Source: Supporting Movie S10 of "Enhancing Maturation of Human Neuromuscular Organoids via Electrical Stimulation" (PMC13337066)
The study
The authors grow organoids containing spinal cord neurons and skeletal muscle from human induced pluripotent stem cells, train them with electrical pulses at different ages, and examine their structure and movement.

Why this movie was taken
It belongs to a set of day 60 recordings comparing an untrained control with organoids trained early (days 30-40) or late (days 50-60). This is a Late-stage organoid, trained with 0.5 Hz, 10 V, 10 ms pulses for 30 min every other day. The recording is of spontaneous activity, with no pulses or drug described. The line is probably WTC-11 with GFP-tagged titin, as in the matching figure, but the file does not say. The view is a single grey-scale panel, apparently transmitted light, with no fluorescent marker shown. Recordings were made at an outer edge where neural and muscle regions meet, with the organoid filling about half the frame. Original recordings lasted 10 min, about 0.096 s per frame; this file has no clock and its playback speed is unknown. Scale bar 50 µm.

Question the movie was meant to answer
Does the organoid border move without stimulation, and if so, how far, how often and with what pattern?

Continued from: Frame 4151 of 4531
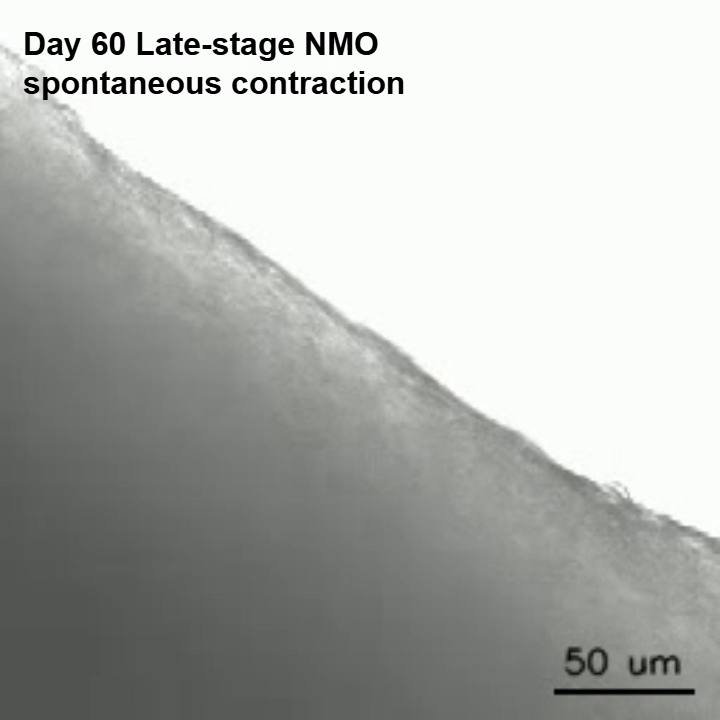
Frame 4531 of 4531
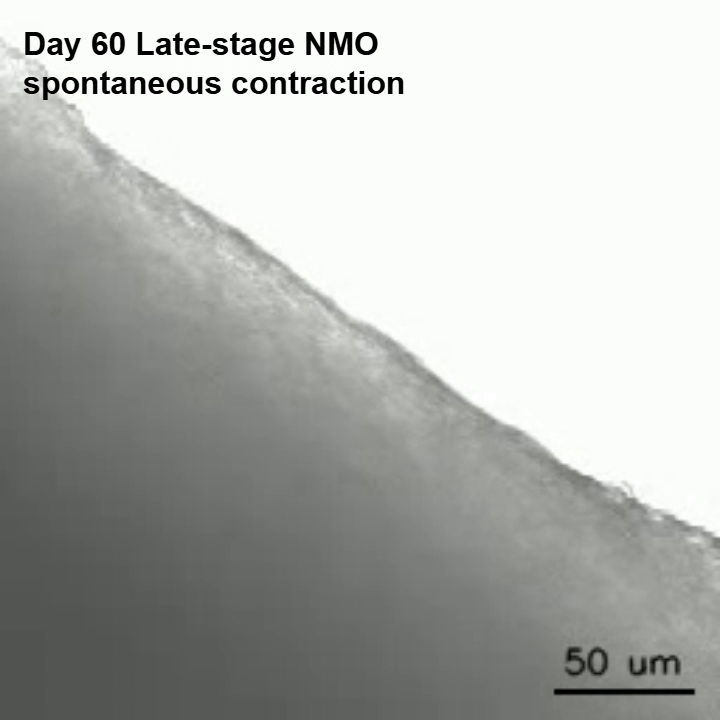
The muscle probably gives three more weak twitches before the recording ends, near frames 4169, 4297 and 4313, each drawing the rim inward and back by about 0.5-0.8 µm, and then none is evident. The looped strands, the irregularity and the rest of the rim are otherwise carried together by only about 1-2 µm, with their spacing almost unchanged. The loops end up lying slightly flatter against the surface, which fits the slow rolling inferred earlier, though focus may contribute.

Overall, the border does move without stimulation, at three scales: a slow, probably passive creep; some two dozen small recoiling twitches of about 0.5-1.3 µm at uneven intervals; and two larger contractions, of 2-3 µm and then 23-32 µm, about 160 frames apart. This is irregular activity rather than steady pacing, with large recruitment rare. Synchronous motor neuron bursts could recruit many fibres in the big pull, but so could coupled, self-depolarising fibres. In other human nerve-muscle organoids, blocking acetylcholine receptors or transmitter release stopped spontaneous contractions [PMC8346474], which favours neurons as the usual trigger but was not tested here. Whether late training shaped this pattern requires comparison with the untrained and early-trained organoids.

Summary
The organoid pairs spinal neurons with skeletal muscle. In muscle generally, depolarisation releases calcium, sarcomeres shorten, and calcium reuptake lets stretched tissue recoil. Up to frame 2211 the border crept outward and along its margin, about 22-24 µm in total and ever more slowly, probably by settling or rolling. From about frame 569 this creep was interrupted by small dips of about 0.5-1.3 µm, inward and often also back along the margin, which recovered within about 8-20 frames and are probably weak twitches. They became more frequent and often larger between about frames 1860 and 2170. Between frames 2211 and 2225 a stronger contraction pulled the rim 2-3 µm, held for about ten frames, and sprang back by frame 2241. Just after frame 2371 a much larger pull hauled the rim 23-24 µm near the strands and about 32 µm toward the far end, all parts apparently starting together. About 55-60% was recovered by frame 2421 and 85% by frame 2441, in uneven steps. A slow tail merged into creep that carried the rim past its earlier position. Weak twitches continued until about frame 4313. The trigger could be motor neuron discharges or self-depolarising fibres. Seconds cannot be given because playback speed is unknown.

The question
The movie largely answers this. The border does move without stimulation. How far: mostly 0.5-1.3 µm per twitch, once 2-3 µm, and once 23-32 µm depending on place along the rim. How often: some two dozen small twitches are detectable in 4,531 frames, at gaps from under 20 to roughly 370 frames after the first one; none was found in the first 500 frames. Pattern: irregular, with a busier stretch before the single large contraction and smaller, scattered twitches after it. The larger events are abrupt, graded along the border and largely reversed, so contraction is the best explanation. The small ones go inward, move the whole rim together and recover, so they are probably contractions too, although tiny jolts of the dish cannot be fully excluded. Slow creep is a separate, probably passive component. The count is a lower limit, since the briefest twitches could fall between the frames examined. Neural origin and any effect of training cannot be judged from this movie alone.

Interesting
Small twitches become more frequent and larger over several hundred frames before the big contraction, and are smaller afterwards. A spinal network building toward a shared burst, or fibres being potentiated by repeated activity, could produce this, but with one large event it could be chance, so confidence is low. Longer recordings would show whether the build-up recurs. Tetrodotoxin and an acetylcholine-receptor blocker, with neuronal calcium imaging, would help separate neural from fibre-autonomous activity. In other human nerve-muscle organoids, curare and botulinum toxin stopped spontaneous contractions [PMC8346474], and curare silenced muscle but not neurons in a related culture [PMC10730704].

In the large pull, displacement grows smoothly toward the far end while landmark spacing near the strands is kept and all parts begin together. The visible rim probably swings as a passive flap on force generated beyond or beneath it. I am moderately confident, though abrupt rolling could mimic this. Whole-organoid imaging of calcium and titin-GFP, if present, could locate the shortening fibres.

The two larger events relax differently: the smaller holds and then springs back, while the larger releases slowly and in steps. Different fibre groups letting go in turn, calcium clearance or matrix viscosity could explain this. I am moderately confident of the slow release but less so of the steps, which uneven frame timing could mimic. Calcium imaging alongside border tracking, with and without slowed calcium reuptake, would test it.

The untrained and early-trained recordings of the same set also creep outward, so the creep is probably a general feature of these recordings rather than a result of late training.

